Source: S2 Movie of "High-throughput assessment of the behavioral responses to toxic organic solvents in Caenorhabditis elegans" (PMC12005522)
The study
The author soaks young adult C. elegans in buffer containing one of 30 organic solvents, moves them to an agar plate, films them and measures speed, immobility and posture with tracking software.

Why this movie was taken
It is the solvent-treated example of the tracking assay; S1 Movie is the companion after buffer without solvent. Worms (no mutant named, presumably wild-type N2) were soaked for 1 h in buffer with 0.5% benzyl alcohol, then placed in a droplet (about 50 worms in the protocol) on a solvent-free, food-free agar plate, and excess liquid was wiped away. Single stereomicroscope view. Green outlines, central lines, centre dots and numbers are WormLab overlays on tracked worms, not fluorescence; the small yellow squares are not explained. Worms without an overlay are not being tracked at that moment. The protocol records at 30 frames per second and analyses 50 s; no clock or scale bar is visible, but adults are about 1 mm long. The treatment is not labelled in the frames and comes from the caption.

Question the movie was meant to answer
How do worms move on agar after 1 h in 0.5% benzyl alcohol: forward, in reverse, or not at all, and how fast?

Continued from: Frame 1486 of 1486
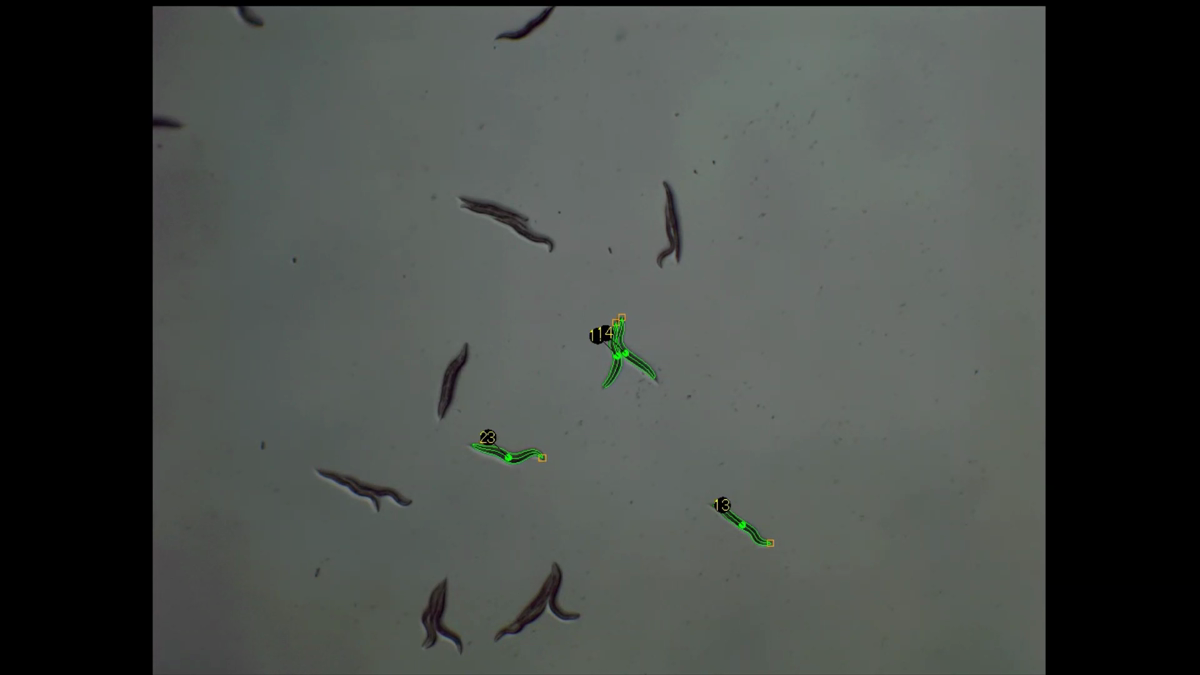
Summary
Each worm crawls when head motor neurons set a bend and, as known from other work, B-type motor neurons and stretch feedback relay it rearward through body-wall muscle against the gripping agar. After benzyl alcohol, this system still works, but slowly and unevenly. Over the first 12 s, worms 3, 5, 10, 11, 12 and 14 lay down travelling bends and advance, the fastest at about 0.15–0.2 mm/s, while 1, 7 and 9 stay almost still. Worm 6 first backs up by a little over a tenth of its length in about 4 s, pauses, then crawls forward from about 8–10 s. Worms 8 and 9 begin travelling at 12–16 s. From about 14 to 23 s, meeting worms slide into side-by-side bundles, probably zipped together by residual liquid, yet keep bending. Rates then fluctuate within animals: 14 restarts by 23 s, 11 nearly stalls and recovers by 48 s, and 1 first clearly advances at 36–42 s. Worm 13 bends mostly its front and gains only about half a length overall. Drug washout or the end of pauses could explain the restarts.

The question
Treated worms crawl forward, slowly and intermittently, or stay nearly in place; worm 6's short, slow backing (about 0.04 mm/s, frames 1–76) is the only clear reversal. Typical travel was 0.03–0.15 mm/s, with worms 10 and 11 approaching 0.2 (frames 1–76) and worm 8 briefly 0.25, perhaps helped by capillary pull (421–481). Worms 1 and 13 barely travel between frames 76 and 694; worm 1's advance by 1252 argues against its lasting paralysis. Worm 7 moved its front but did not clearly travel before it merged into a bundle. In the untreated companion movie, tracked worms cover about 0.2 body length per second, against a median near 0.04 here over 2.5 s windows, and none drops below 0.02, as about a third of the windows do here. Head bends there take about 2.2 s per cycle, against roughly 3 s in worm 10, 4 s in 5 and 12, and 6 s in 3. This fits a solvent effect on both wave rate and continuity, though it is one plate each. Speeds assume 30 frames per second and 1 mm adults. Tracked worms fall from 12 to 4 through contact and exit, so overlays omit active animals, and outlines are false where bodies overlap (worms 9 and 12).

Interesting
1. Head bending outlasts trunk travel. Worm 11 swings its front strongly at 26–31 s while barely advancing, and 13 bends mainly its front for long periods. Trunk relay may be more solvent-sensitive than head circuits; moderately sure of the pattern, unsure of the cause. Calcium imaging of B-type neurons and muscle, in treated and untreated worms and during washout, would separate weak relay from pausing.

2. Contact does not trigger visible withdrawal. Worms 5 and 10, 12 at its bundle, and 11 with 14 continue without reversing. This is weak evidence for dulled ASH-to-AVA signalling: in the companion, worms also cross one another without backing off (6 and 22), and most clean tracks there show no reversal, although one lone worm (27) clearly backs up and turns. Worm 6's backing shows that the reversal circuit is not abolished here. Low confidence in any sensory deficit; test with calibrated nose touch, then optogenetic AVA activation.

3. Bundled worms move together. One untracked pair bends in step and advances about 0.4–0.5 length at 31–36 s. An untreated pair in the companion also bends in step for about 10 s, so neither pairing nor joint bending needs solvent; what differs is that treated worms mostly stay in bundles, perhaps because weak thrust cannot break the liquid's hold. Moderate confidence in the joint bending, low in the mechanism. Compare phase and escape from pairs on wetter and drier agar, including mechanosensory mutants.

